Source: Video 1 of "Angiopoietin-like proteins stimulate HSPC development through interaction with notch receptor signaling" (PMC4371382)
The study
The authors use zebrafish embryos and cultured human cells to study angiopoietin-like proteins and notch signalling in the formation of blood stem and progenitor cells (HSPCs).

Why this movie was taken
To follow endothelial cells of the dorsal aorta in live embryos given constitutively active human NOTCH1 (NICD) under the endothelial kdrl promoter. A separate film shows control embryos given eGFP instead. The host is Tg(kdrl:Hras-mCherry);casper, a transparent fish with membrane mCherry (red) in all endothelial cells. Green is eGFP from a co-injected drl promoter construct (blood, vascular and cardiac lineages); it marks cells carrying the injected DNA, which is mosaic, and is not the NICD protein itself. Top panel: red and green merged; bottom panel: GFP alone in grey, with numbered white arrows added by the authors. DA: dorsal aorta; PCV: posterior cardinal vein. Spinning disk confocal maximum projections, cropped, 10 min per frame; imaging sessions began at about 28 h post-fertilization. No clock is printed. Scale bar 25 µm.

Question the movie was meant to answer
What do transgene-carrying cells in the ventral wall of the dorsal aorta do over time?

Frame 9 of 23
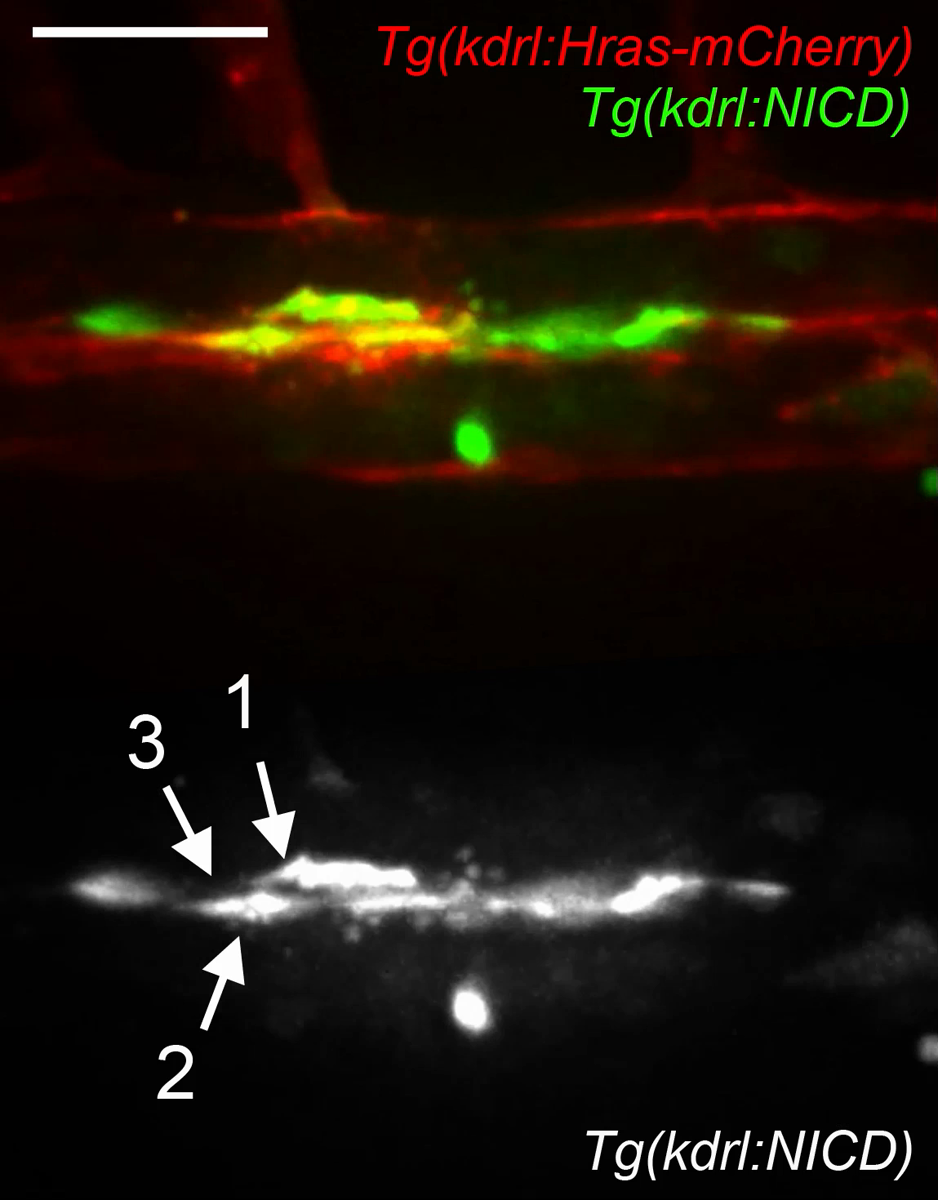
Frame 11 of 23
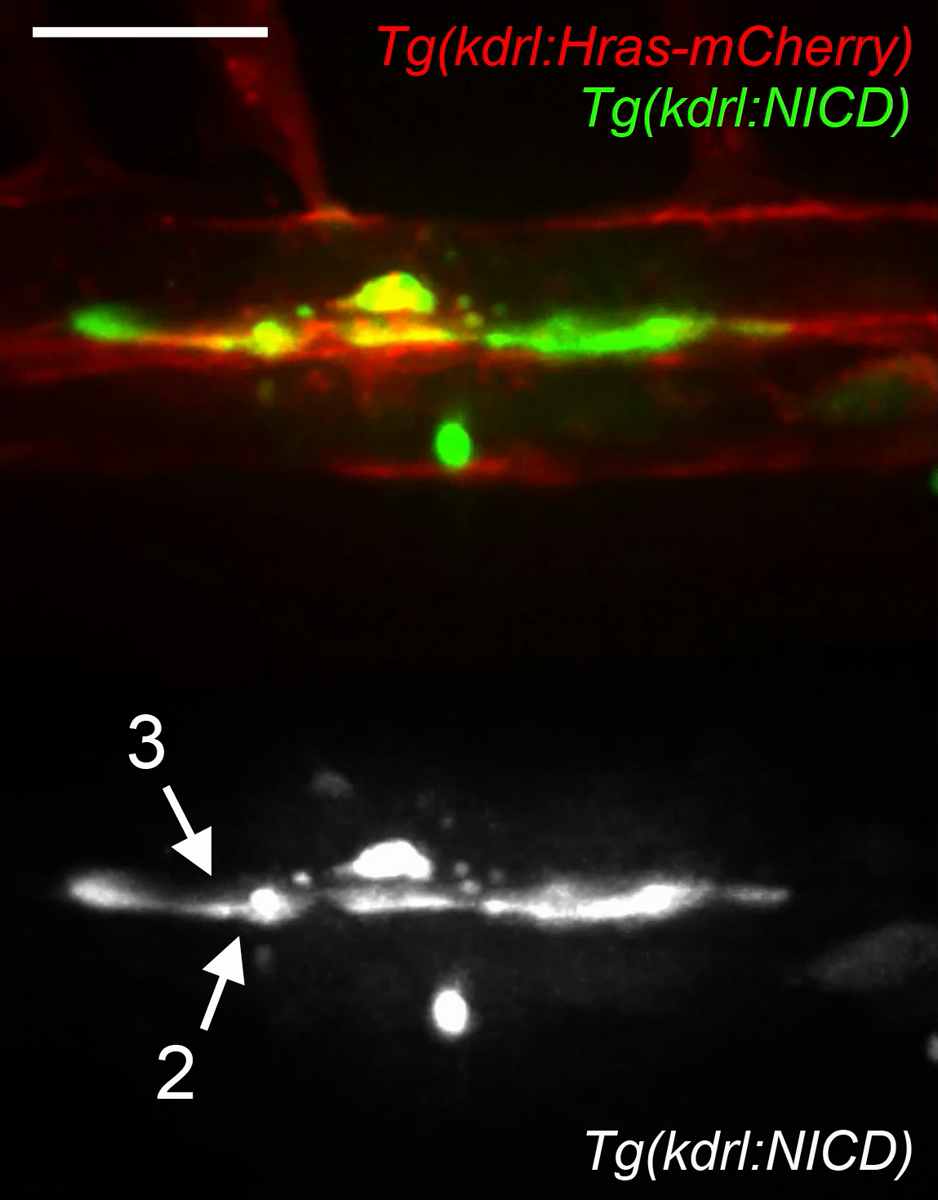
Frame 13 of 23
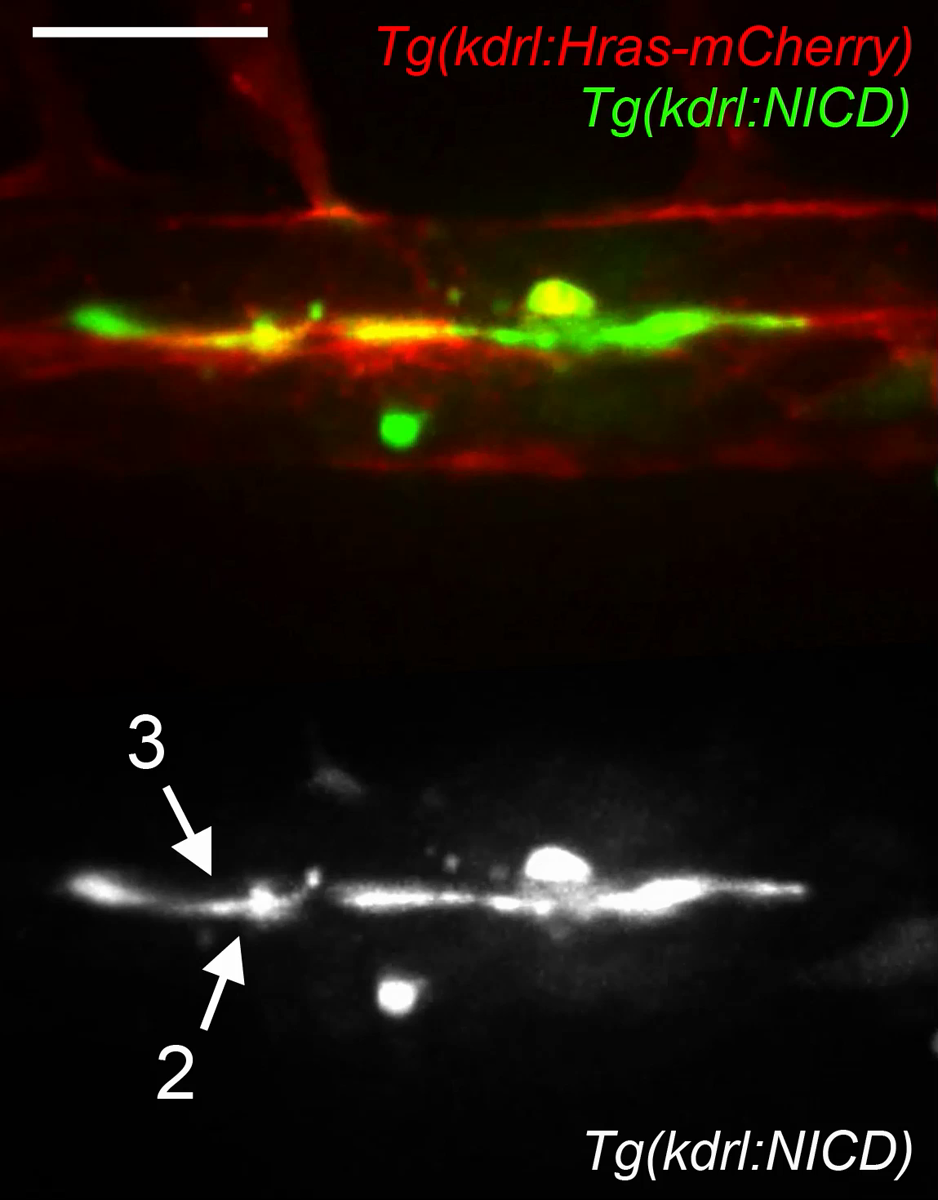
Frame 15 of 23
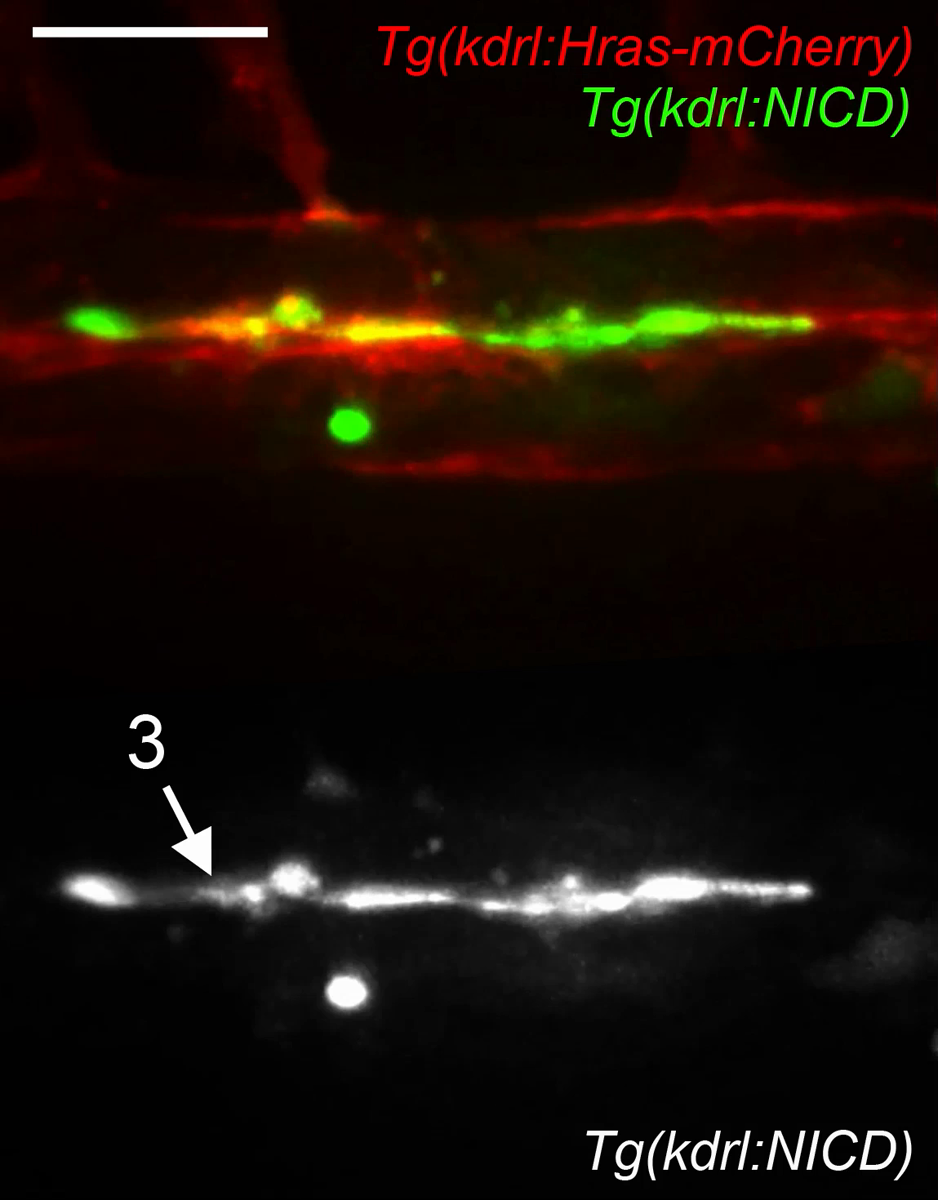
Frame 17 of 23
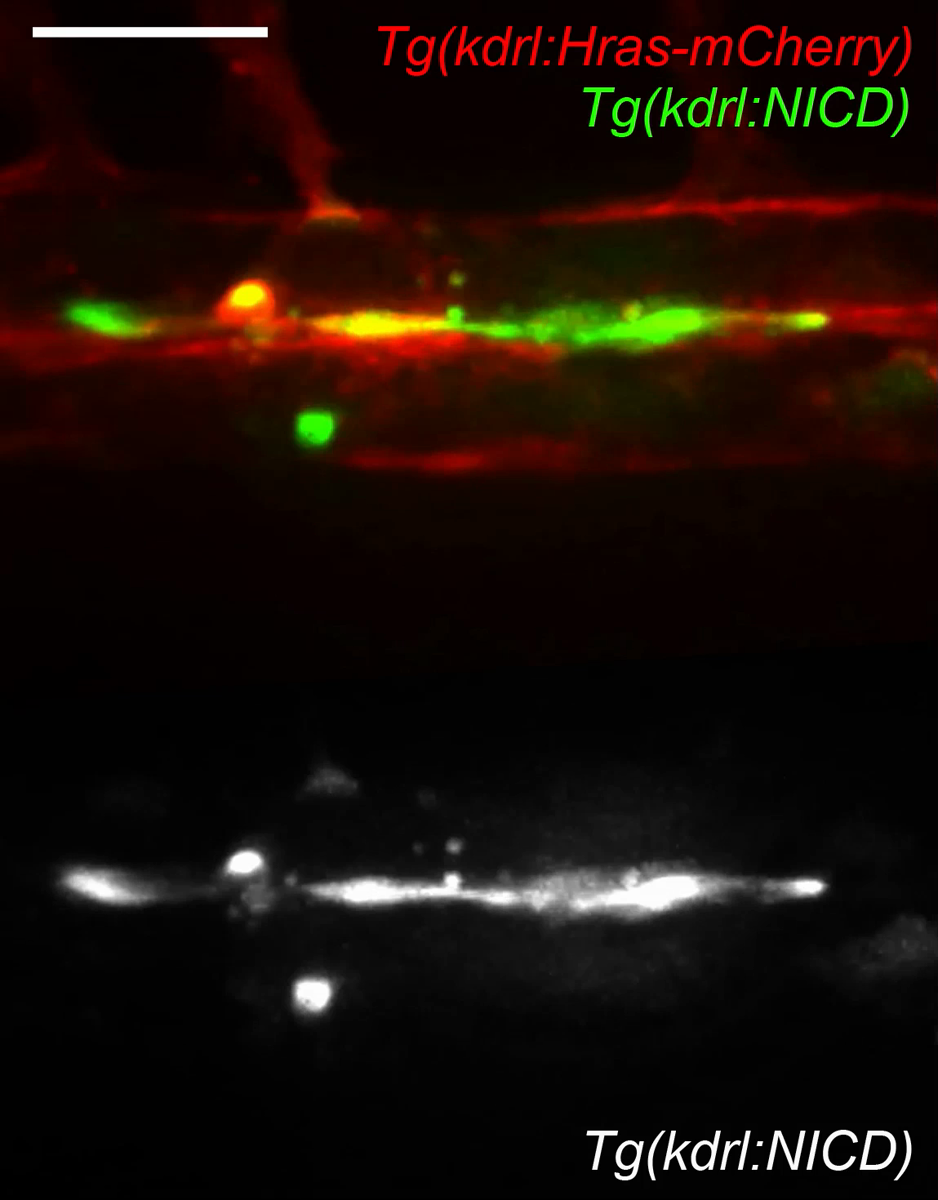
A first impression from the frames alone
Cells round up into the lumen instead of bending toward the vein. Seen: cells 1 and 3 form smooth domes on the luminal side, with a dark gap or grains left beneath, and never visibly enter the space above the vein. Established: zebrafish HSPCs usually leave the aortic floor on the vein side, whereas luminal release is typical of mouse and bird aortic clusters. Inference: forced Notch activity could change exit polarity, perhaps through apical-basal or junction defects. Alternatively, these cells are dying and being extruded. In a projection a side-wall cell could look luminal.

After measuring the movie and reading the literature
Budding aortic cells bulge into the vessel lumen
In one zebrafish embryo with permanently active Notch, three numbered cells round up on the blood-filled side of the main artery's floor in the projected film, rather than toward the vein; without depth it cannot be proved, Notch cannot be blamed, and the same reversed exit is already known in embryos without blood flow.

Zebrafish blood stem cells normally leave the aorta by bending toward the vein, into the sub-aortic space. What this film lacks should be said first: depth, flow speed, death or blood markers, a second NICD movie, and control cells that bud. It can therefore show an appearance, in 3 cells of 1 embryo, but no cause.

The appearance is real. In projection, all 3 numbered cells form domes on the luminal side and none is seen entering the sub-aortic space; cell 2 counts on one frame and the authors' label. Cell 1 shortens from about 20 to 8 µm, its centre reaches 4.9 µm above the floor, a gap opens beneath it, and it slides 21 µm tailward over its neighbour before vanishing by frame 14. Cell 3 becomes a bead that slides 27 µm the same way along the floor. Drift is about 1 µm. A cell in the vein drifts headward, so each seems to move downstream in its own vessel; that is inference, since flow was not measured.

Several measurements speak against a strong reading. Cell 1's green signal was already 2.4-3.2 µm above the floor in 7 of 7 frames before rounding, so it may be a side-wall cell. In the control, a cell without GFP bulges into the lumen in 32 of 32 frames, 5.3-8.0 µm above the nearby floor, and never leaves: bulging needs no transgene. Cell 3 shrinks and dims, suggesting death, but an unrelated vein cell also shrinks and dims, and grains were present from frame 1.

The source paper prints these domes in Figure 3A and counts such events as budding HSPCs in 3C; the passages read say nothing of direction or fate. The kind of event is known: Lancino and colleagues abolished the heartbeat and saw ovoid cells emerge into the lumen in 3 of 3 films, never in controls, with two released cells bursting; later papers repeat this. What remains new is only a similar picture in one NICD embryo. Passing cells suggest some circulation here, but weak flow could still explain it.

I put luminal exit of at least one cell at about 60%, and a Notch-driven reversal at about 8%. The practical caution is modest: in this embryo, events counted as budding may not be canonical emergence, and the original z-stacks could settle it.

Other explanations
1. Projection of a side-wall cell: about 40% for cell 1 (raised after a check: 7 of 7 frames above the floor before rounding), about 20% for cell 3, which sits in profile on the floor line. Against: extra lift, gap, 21 µm slide over a neighbour.
2. Extrusion of dying or stressed cells: about 35% for at least one of 3. For: grains, small size of cell 3, loss of GFP in frame 23. Against: grains present from frame 1; the vein cell shrinks and dims as well; cell 1 smooth and bright to frame 13; basal blebs occur in normal EHT (PMC6105311).
3. Weak flow or handling: about 25%. For: PMC6105311 obtains this phenotype without heartbeat; round cells linger in or near the vein in both movies. Against: cells seen in one frame only, DA frame 2 and PCV frame 4, suggest circulation; brief tricaine arrest in that paper did not reverse exit. Not measurable at 10 min per frame.
4. NICD reverses exit direction: about 8%. Plausible, untested; 1 embryo, no budding control cells, and the control bulge speaks against need for the transgene.
5. Drift, splice or display artefact: under 5%.
Rivals 1-4 overlap, so they do not sum to one.

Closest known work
Nearest: PMC6105311 (Lancino 2018, opened). In silent-heart morphants cup-shaped cells are absent, ovoid cells protrude into the aortic lumen, luminal emergence in 3 of 3 movies, never in controls; two released cells burst. Same: ovoid shape, luminal side, fragments. Different: no flow, 48 hpf, some single optical planes, no Notch change. Left as new: only that a similar picture occurs in one NICD-injected embryo with probable circulation.
PMC8085226 (opened): restates inward as well as outward extrusion, ovoid shape and bursting when flow or mechanosensing is impaired.
PMC8539454 (opened): review; silent-heart exit may reverse into the lumen.
PMC11136496 (opened): two zebrafish EHT types tied to apicobasal polarity; states that cells extrude to the sub-aortic space and not into the lumen. No NICD.
PMC13020419 (opened): sclerotome-derived cells enter the aortic lumen independently of EHT.
PMC7291788 (opened): review; low flow raises extrusion.
No paper on exit direction under NICD was found in ten title-and-abstract searches of open papers; Campinho 2020 (Cell Rep) was searched for and not found there, so not read.

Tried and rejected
Drift or splicing: at most about 1 µm of field shift. Rise of cell 1 from the floor as a clean event: rejected in part, it was already above the floor line in frames 1-7. Grain counts as a death readout: low, unsteady, present from frame 1. Shrinkage of cell 3 as death: weakened, the vein cell shrinks too. Flow from one-frame objects: the difference-from-median test is dominated by the buds and the vein cell, so only the by-eye note of a check remains. Absence of a bulge in the control: rejected. The fixed control box for dome colour was mixed with green neighbours, so GFP-negative is by eye. Red brightening of cell 3: saturated, not used.

